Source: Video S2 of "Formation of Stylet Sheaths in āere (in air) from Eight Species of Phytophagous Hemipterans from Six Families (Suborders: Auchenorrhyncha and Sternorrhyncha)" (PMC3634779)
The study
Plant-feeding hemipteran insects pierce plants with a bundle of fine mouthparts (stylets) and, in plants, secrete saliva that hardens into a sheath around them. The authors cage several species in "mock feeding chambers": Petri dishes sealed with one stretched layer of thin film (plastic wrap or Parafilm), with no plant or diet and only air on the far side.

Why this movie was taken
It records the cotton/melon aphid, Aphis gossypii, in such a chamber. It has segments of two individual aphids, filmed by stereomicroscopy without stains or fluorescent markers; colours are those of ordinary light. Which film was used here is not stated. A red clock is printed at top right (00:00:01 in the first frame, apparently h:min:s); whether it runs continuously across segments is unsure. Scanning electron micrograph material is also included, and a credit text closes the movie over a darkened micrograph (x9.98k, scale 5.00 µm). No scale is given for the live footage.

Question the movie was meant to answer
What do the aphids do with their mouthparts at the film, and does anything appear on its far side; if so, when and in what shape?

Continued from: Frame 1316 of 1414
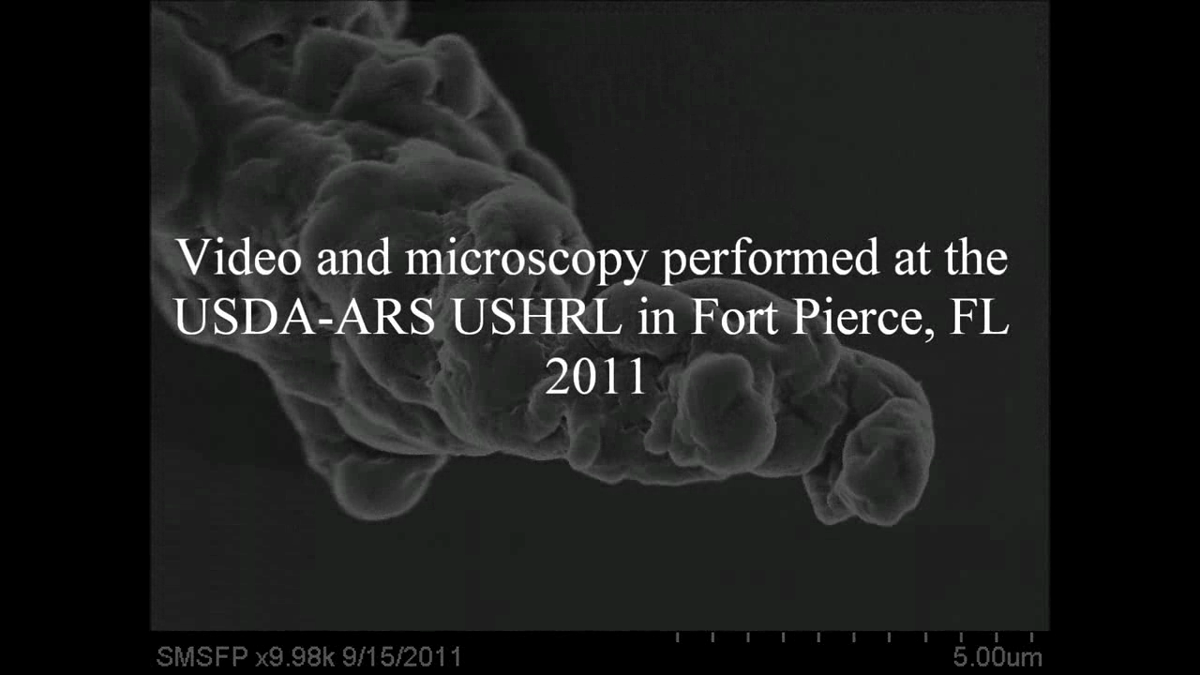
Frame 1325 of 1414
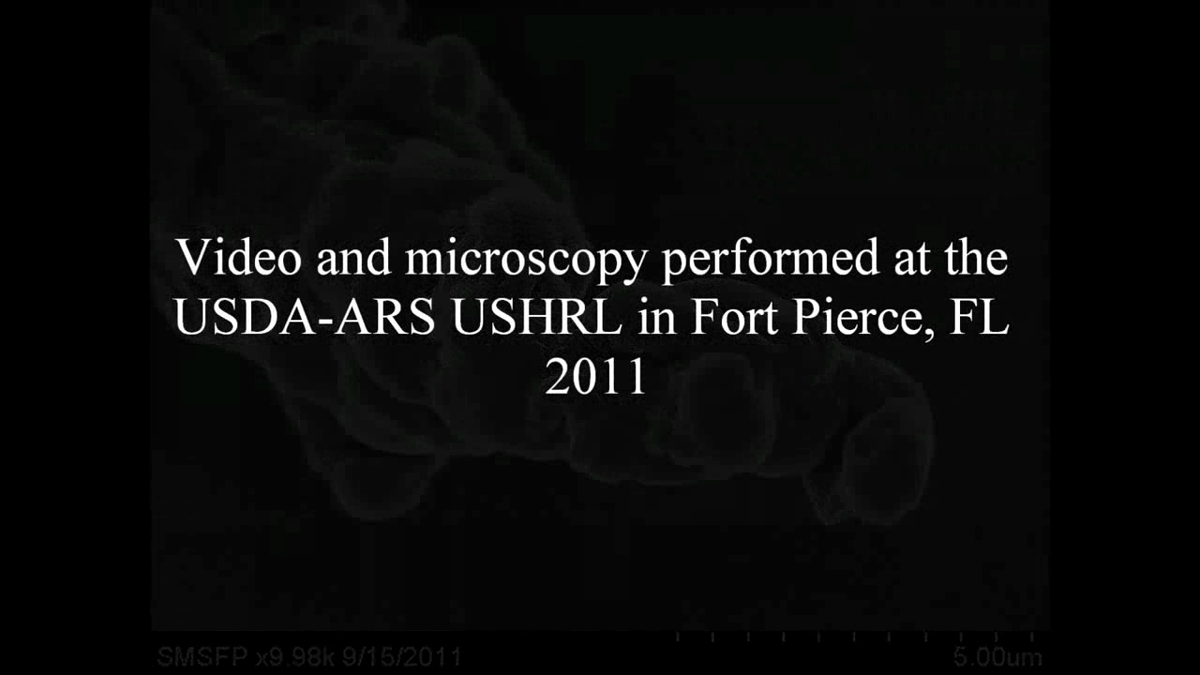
The set saliva shows no biological change as the micrograph fades almost to black. Its lobes and terminal bead keep their outlines and positions for as long as they can be followed, so their disappearance reflects the video fade, not collapse or dissolving. This adds nothing about how the sheath formed.

The micrographs show that the material identified as gelling saliva held a beaded, three-dimensional form. If the titles are right that it set in air across plastic wrap, plant tissue is not needed to mould or harden it. Which stimulus triggered its release remains open. Work on other aphids suggests mechanical resistance during piercing, or the pressure sensed around the stylets, as possible triggers (PMC5156713), and these clips cannot separate contact from piercing.

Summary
Aphids probe plants with a stylet bundle guided by the labium, while gelling saliva hardens around it as a sheath. Here kitchen plastic wrap replaces the plant, according to the opening title, and only air lies beyond it. The first aphid holds its labial tip at one spot from the start of the clip to just before 8 s on the clock. At about 5 s a neighbour's appendage appears beside it; the body then swings, one leg resets its footing, and the neighbour's head arrives. The aphid withdraws the labium and walks away by 13 s. A bright point stays at the probed spot.

In the second segment, whose clock shows 8–19 s, another aphid keeps its tip planted, pivots about it from just before 13 s, then lifts it at 15 s and departs. A bright, bent point remains.

Still micrographs then show finished saliva: a branched mass about 25 µm across with a tapering, beaded arm. Pulsed secretion of quickly setting saliva probably produced the beads, as in sheaths other aphids form in diet (PMC3462764). No stylets were identified and no sheath was clearly seen growing.

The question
The movie answers partly. Both aphids brace the labial tip on the film for seconds and then leave (frames 140–410, 488–755). A tiny point is at the tip from the earliest usable views and stays after departure. It lies between the aphid and the observer, on or in the film, and is probably gelled saliva, either flange or sheath. Material captioned as sheath secretion in the study's psyllid movie gives a similar reflection. Neither spot was seen empty beforehand, so a pre-existing particle is possible and the time of appearance is not shown. In both clips the end nearest the labium brightens before withdrawal, at about 6 s and between 12 and 13 s, but while the labium tilts, so uncovering cannot be told from new saliva. Piercing is not visible.

Shape is answered best, by frames 902–1301: lobed and beaded, with a tapering arm. That this formed in air rests on the titles, and the micrographed deposit is not linked to either filmed aphid.

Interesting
1. The labial tip acts as a pivot: both bodies turned while it stayed nearly fixed (frames 254, 647), by about 10 and 30 degrees. I am confident of the pivoting, not its cause. Inserted stylets, an adhesive saliva flange or simple pressure could anchor it. Side-view filming with force sensing, or detachment tests after blocking salivation, could separate these.

2. The first aphid's swing and withdrawal both follow a neighbour's approach (frames 238–304). I am confident of the order; disturbance as the cause is likely but a guess from one case. Comparing probe lengths of isolated and grouped aphids would test it.

3. The deposit has several lobes and an arm that ends in an apparently closed bead about 1.3 µm wide (frames 902, 1184, 1301). The lobes could record repeated stylet extensions or saliva piling up, and the bead could be a last drop the stylets never pierced. A closed surface says little about the inside, since another aphid's sheaths keep an empty internal canal behind a plugged entry (PMC3462764). Optical or focused-ion-beam sections of an air-formed sheath would show whether it has a canal and whether the canal branches.

